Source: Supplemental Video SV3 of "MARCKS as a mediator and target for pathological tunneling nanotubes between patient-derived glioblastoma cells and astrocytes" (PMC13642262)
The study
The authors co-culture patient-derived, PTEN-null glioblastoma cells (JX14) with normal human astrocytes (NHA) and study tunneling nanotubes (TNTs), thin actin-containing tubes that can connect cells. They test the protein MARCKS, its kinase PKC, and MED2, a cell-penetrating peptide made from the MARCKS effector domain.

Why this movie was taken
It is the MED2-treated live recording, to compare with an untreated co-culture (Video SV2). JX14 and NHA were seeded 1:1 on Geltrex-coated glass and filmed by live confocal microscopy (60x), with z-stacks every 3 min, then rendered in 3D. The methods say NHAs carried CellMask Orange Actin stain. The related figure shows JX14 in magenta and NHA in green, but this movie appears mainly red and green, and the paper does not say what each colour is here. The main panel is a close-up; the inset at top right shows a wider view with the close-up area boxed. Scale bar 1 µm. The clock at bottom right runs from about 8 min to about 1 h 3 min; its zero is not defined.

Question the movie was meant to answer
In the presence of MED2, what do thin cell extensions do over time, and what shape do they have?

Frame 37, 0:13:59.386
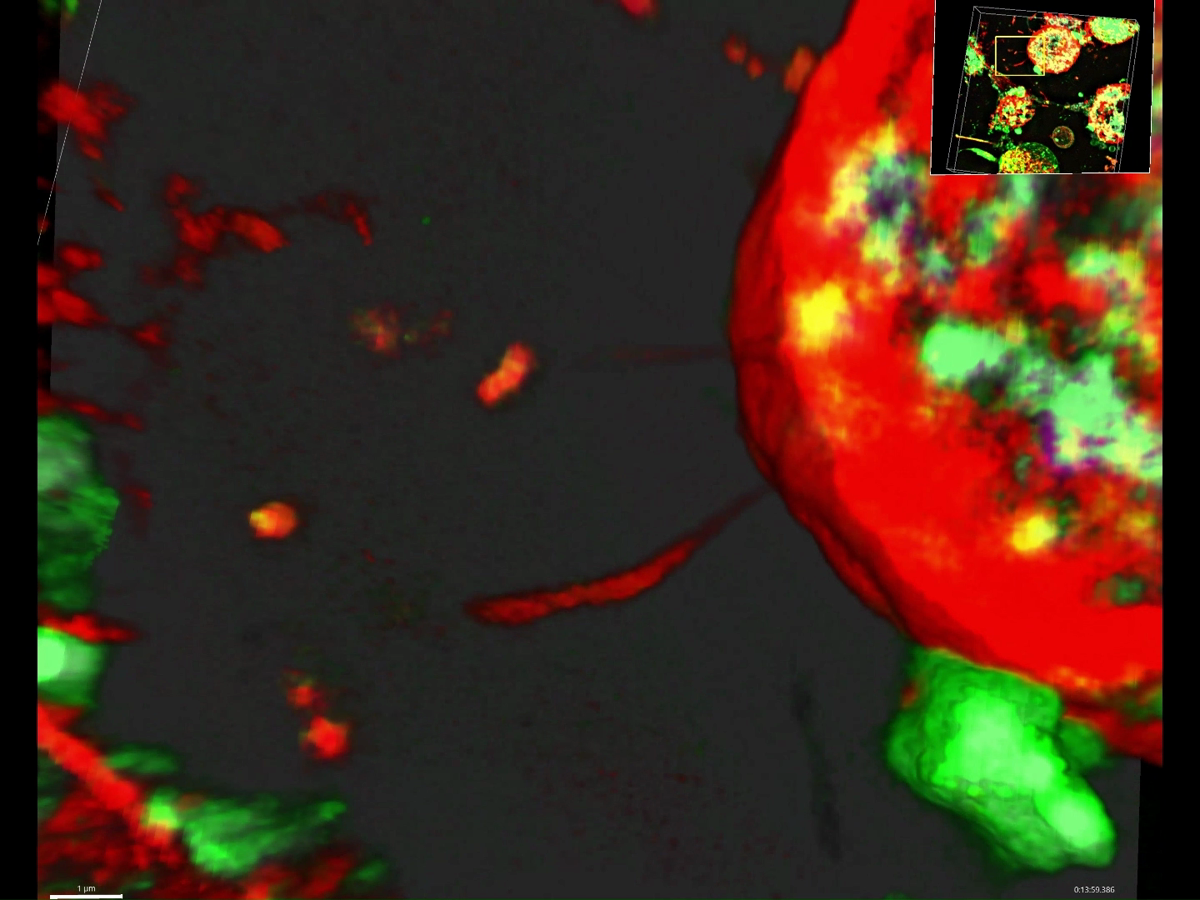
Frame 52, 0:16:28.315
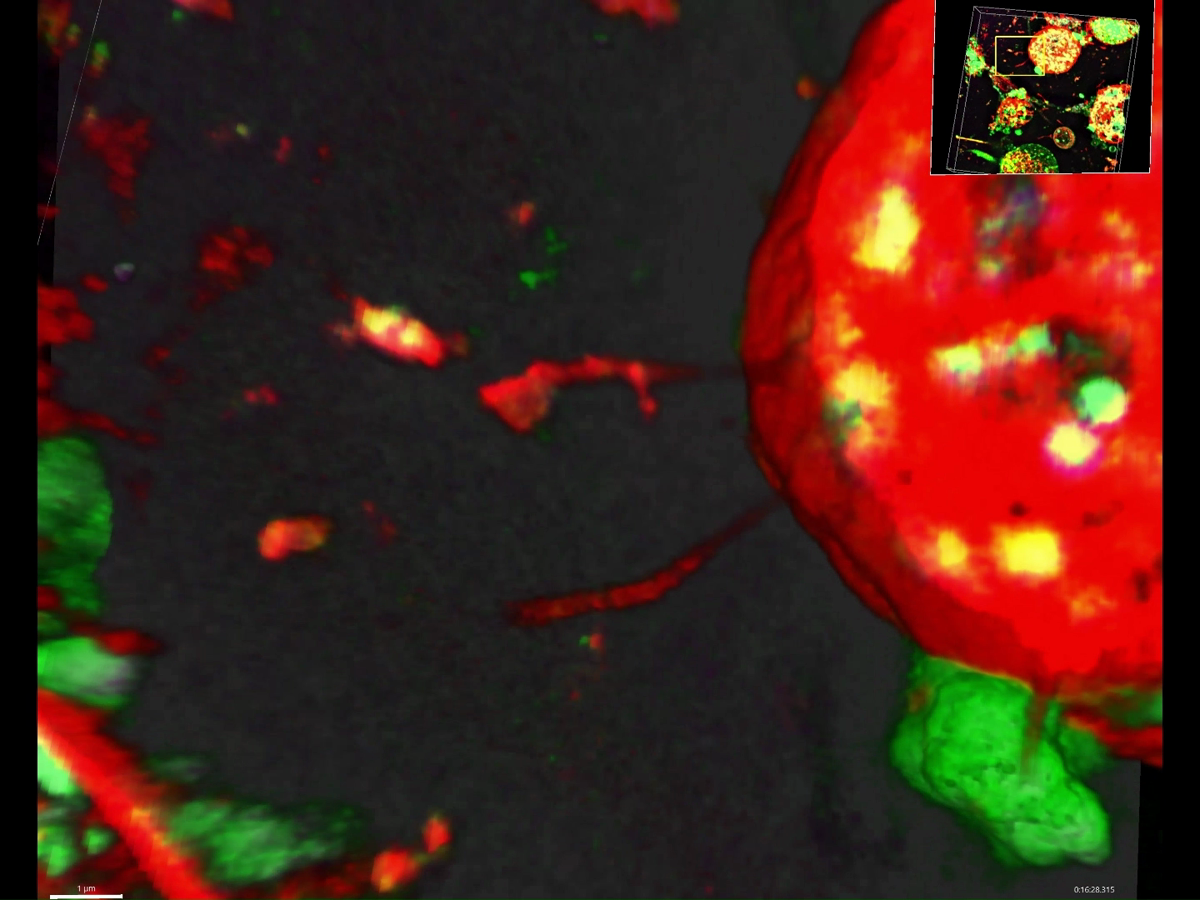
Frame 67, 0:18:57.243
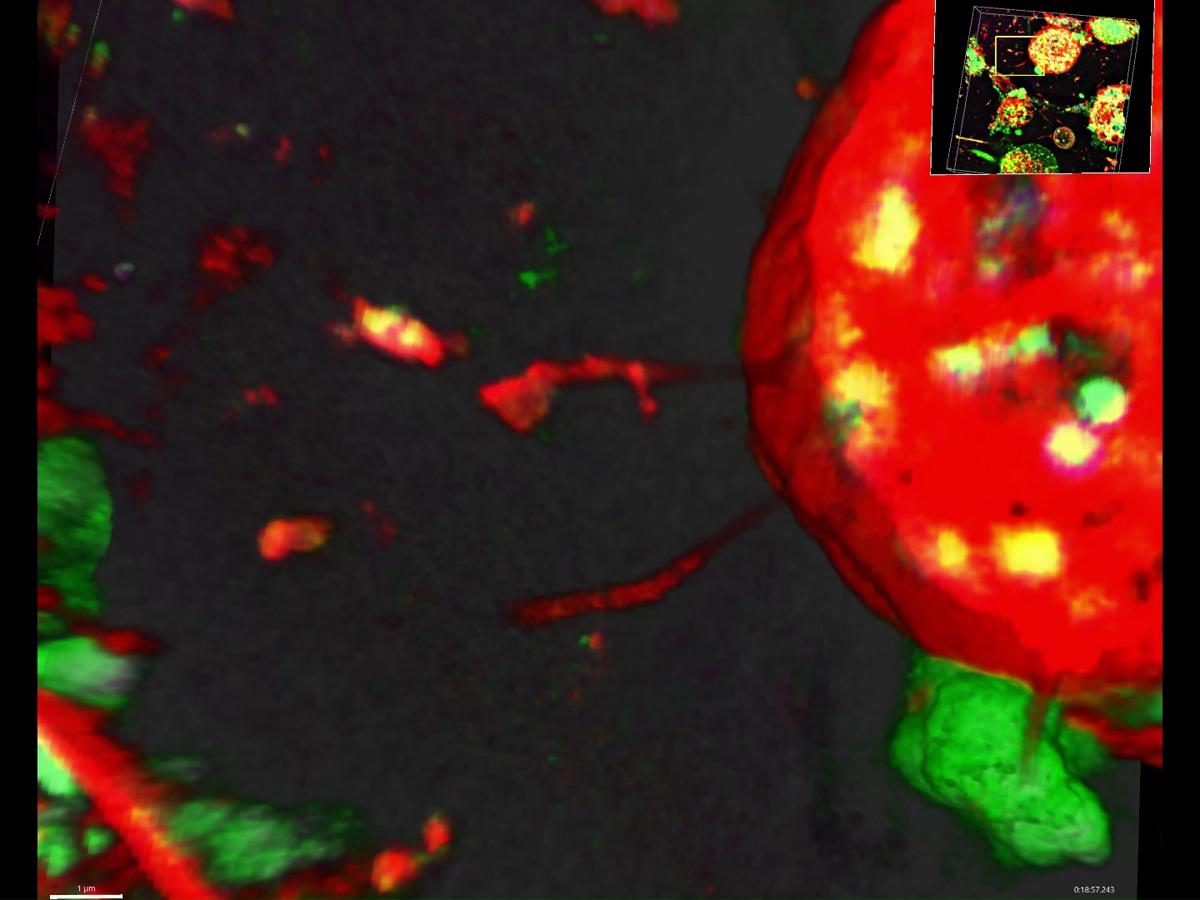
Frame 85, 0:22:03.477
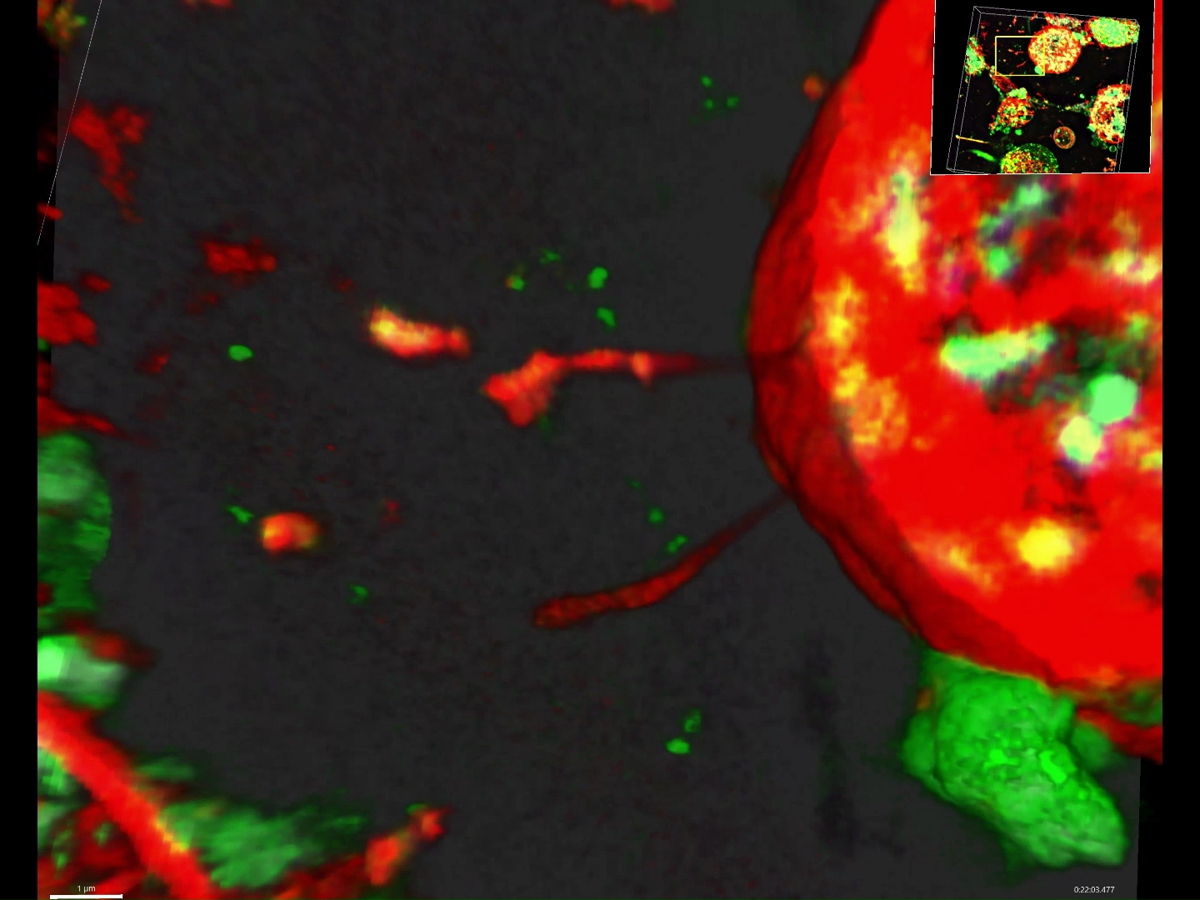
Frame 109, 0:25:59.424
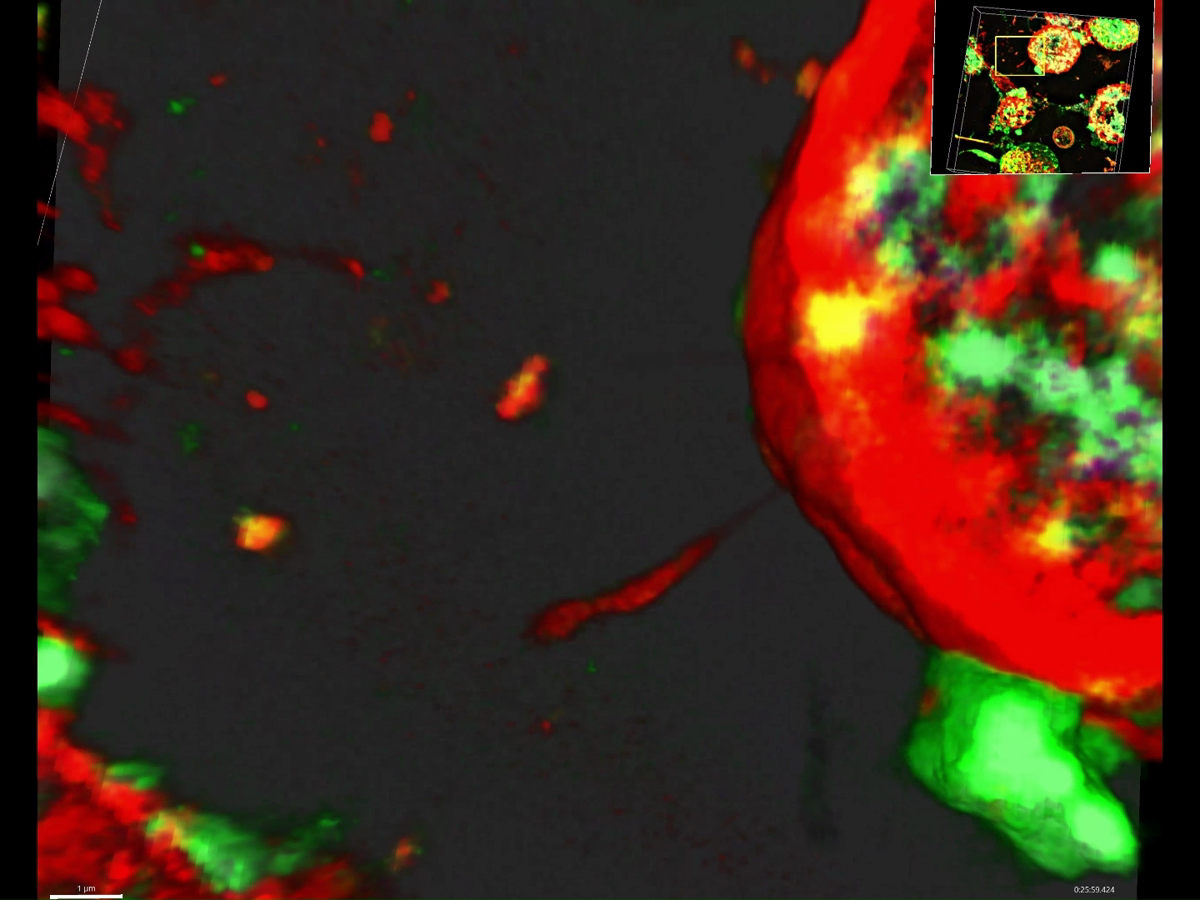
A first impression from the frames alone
Separately seen pieces line up as a possible broken or out-of-slab path across the gap. Seen: the opposite cell's strand tip, the elongated dual-labelled body beyond it (16-24 min), the isolated body or swollen tip nearer the large cell (12-38 min) and the second process (16-24 min) lie roughly end to end. Small dual-labelled dots recur in the same corridor at about 38 and 53-55 min. The faint beaded thread at about 1 h 3 min runs from the strand toward the earlier position of the swollen tip. No single volume shows them joined. Inference: they may be parts of one thin, sagging or fragmenting connection that the imaged slab samples at different depths, which would change the reading that extensions here simply end freely. Chance alignment of debris is the main alternative, because the pieces come from different times and depths.

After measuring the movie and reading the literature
Focus shifts may break one extension into pieces
In one movie, pieces between two cells line up in 2 of 14 volumes, and at least two of them are probably one extension that the drifting imaging depth cuts into parts; a full bridge to the other cell is not shown.

The test that would settle this, raw z-stacks registered in depth, could not be run. Everything about depth below is inferred from one rendered movie.

Does a chain of pieces between two cells hint at a connection that the movie hides? The movie holds 14 stable volumes plus one first frame. In 2 of 14 volumes (16-24 min) the opposite cell's red patch, a dual-labelled body and the swollen tip and stalk of the large cell's second process lie end to end, with dark gaps of 0.15-0.7 µm. Shuffling the free objects rarely gives so short a dark path (p=0.008 and 0.004). But this is one corridor, chosen after the fact, with the same objects in both volumes, and a simpler test gives 6-11%. A clear bridge is seen in neither volume.

The 'out-of-slab' half has better support. The isolated body at 12-38 min sits at or near the tip position in v1-v6, and in v2 a root piece of stalk points at it. The stalk is strong only in v3-v4, and other things change then: more red cortex and a bluish background; 10 of 16 small red objects elsewhere are brighter than in both flanking volumes, against at most 2 in any other pair; and the first process visibly joins the cell only then. I infer that the slab dipped towards the coverslip, at about 75%.

Several results count against this. Only 3 of those 16 objects more than double, while the stalk rises several-fold. Cortex and stalk do not peak in the same volume, and the isolated body is greener than the v3 tip. The stalk is undetected in v1, v5 and v6, and the tip is lost in v7. Real growth and retraction, perhaps onto a particle already there, keeps 20-25%.

The dual-labelled body is probably a fragment or debris: it is richer in green and blue than the tip, and a similar body lies alone in the gap. The late dots and the thread at 63 min make no path to the large cell.

The paper describes a 12-min TNT event under MED2 and a second TNT pinching off; Figure 3H was not available, so matching its boxes to these processes is my inference. Neither other movie shows such a chain, but neither is a fair test. Guidelines already ask for z-stacks. What is left is a caution about this one movie; cause and any MED2 effect are untested.

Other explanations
1. One continuous thin connection across the gap in v3-v4. For: order better than shuffled (p 0.004-0.008), gaps 0.15-0.7 µm. Against: clear bridge in 0 of 2 volumes, colour change at the body, corridor chosen afterwards. About 15%; a connection that has already broken, about 10% more.

2. The second process really forms, extends and retracts, as the paper reads such an event, or grows to a particle already there and withdraws. For: stalk change is larger than that of most other objects; body and tip differ in green. Against: the body is in place before the stalk and stays after it; the change is field-wide (10 of 16). About 20-25%.

3. Chance alignment of debris. For: many particles, 6-11% by the simple null. Against: shuffle null. About one third for the dual-labelled body.

4. Late dots and the 63-min thread belong to the same path. Against: borderline signal, no path to the large cell. About 10%; a retraction fibre or filopodium of the opposite cell is likelier (inferred).

5. Codec or display. Pieces survive frame averaging; the grey floor may hide weak links.

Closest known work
PMC13642262 (opened, source): same movie; reports the 12-min event, pinching off and fragments; no slab-depth or alignment check found in the passages read. Left as new: this movie's stalk change coincides with a field-wide change, and the order of pieces beats a shuffle.
PMC7174938 (opened, passages; nearest other paper): TNT imaging guidelines; z-stacks are needed to show a protrusion hovers, some TNTs run at an angle. Same principle; not a time-lapse where depth change mimics growth or breakage.
PMC8282675 (opened, passages): glioblastoma-astrocyte TNTs; TNTs in the top plane, filopodia attached at the bottom plane. Relevant because this process is seen best near the inferred floor.
PMC11035862 (opened, passages): live TNT imaging with z-stacks and STED; no matching case in the passages read.
PMC7018976 and PMC11473597 (search openings only): beaded nanotubes; migrasomes on retraction fibres.

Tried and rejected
- Straight-chord intensity: finds the v2 stalk, no clear bridge in the gaps; misses the stalk in v1, v5 and v6, so it cannot prove absence.
- Row-by-row path comparison: all rows converge, uninformative; replaced by shuffling (a first shuffle run, a check, gave no output).
- Inset thread and second haze box: wrong regions, discarded.
- Inset all-colour count: 56 and 52 in v3-v4 but also 56 in v2, so it does not single out v3-v4. Red-only count: 36 and 32 against 18-24 in v1, v2, v5, v6.
- Object-by-object test added at the check: 10 of 16 brighter, only 3 more than double; late pairs have few objects (0-5), so weak controls.
- Late dots and thread as part of the path: not supported.
- Main Fig. 3: not offered.

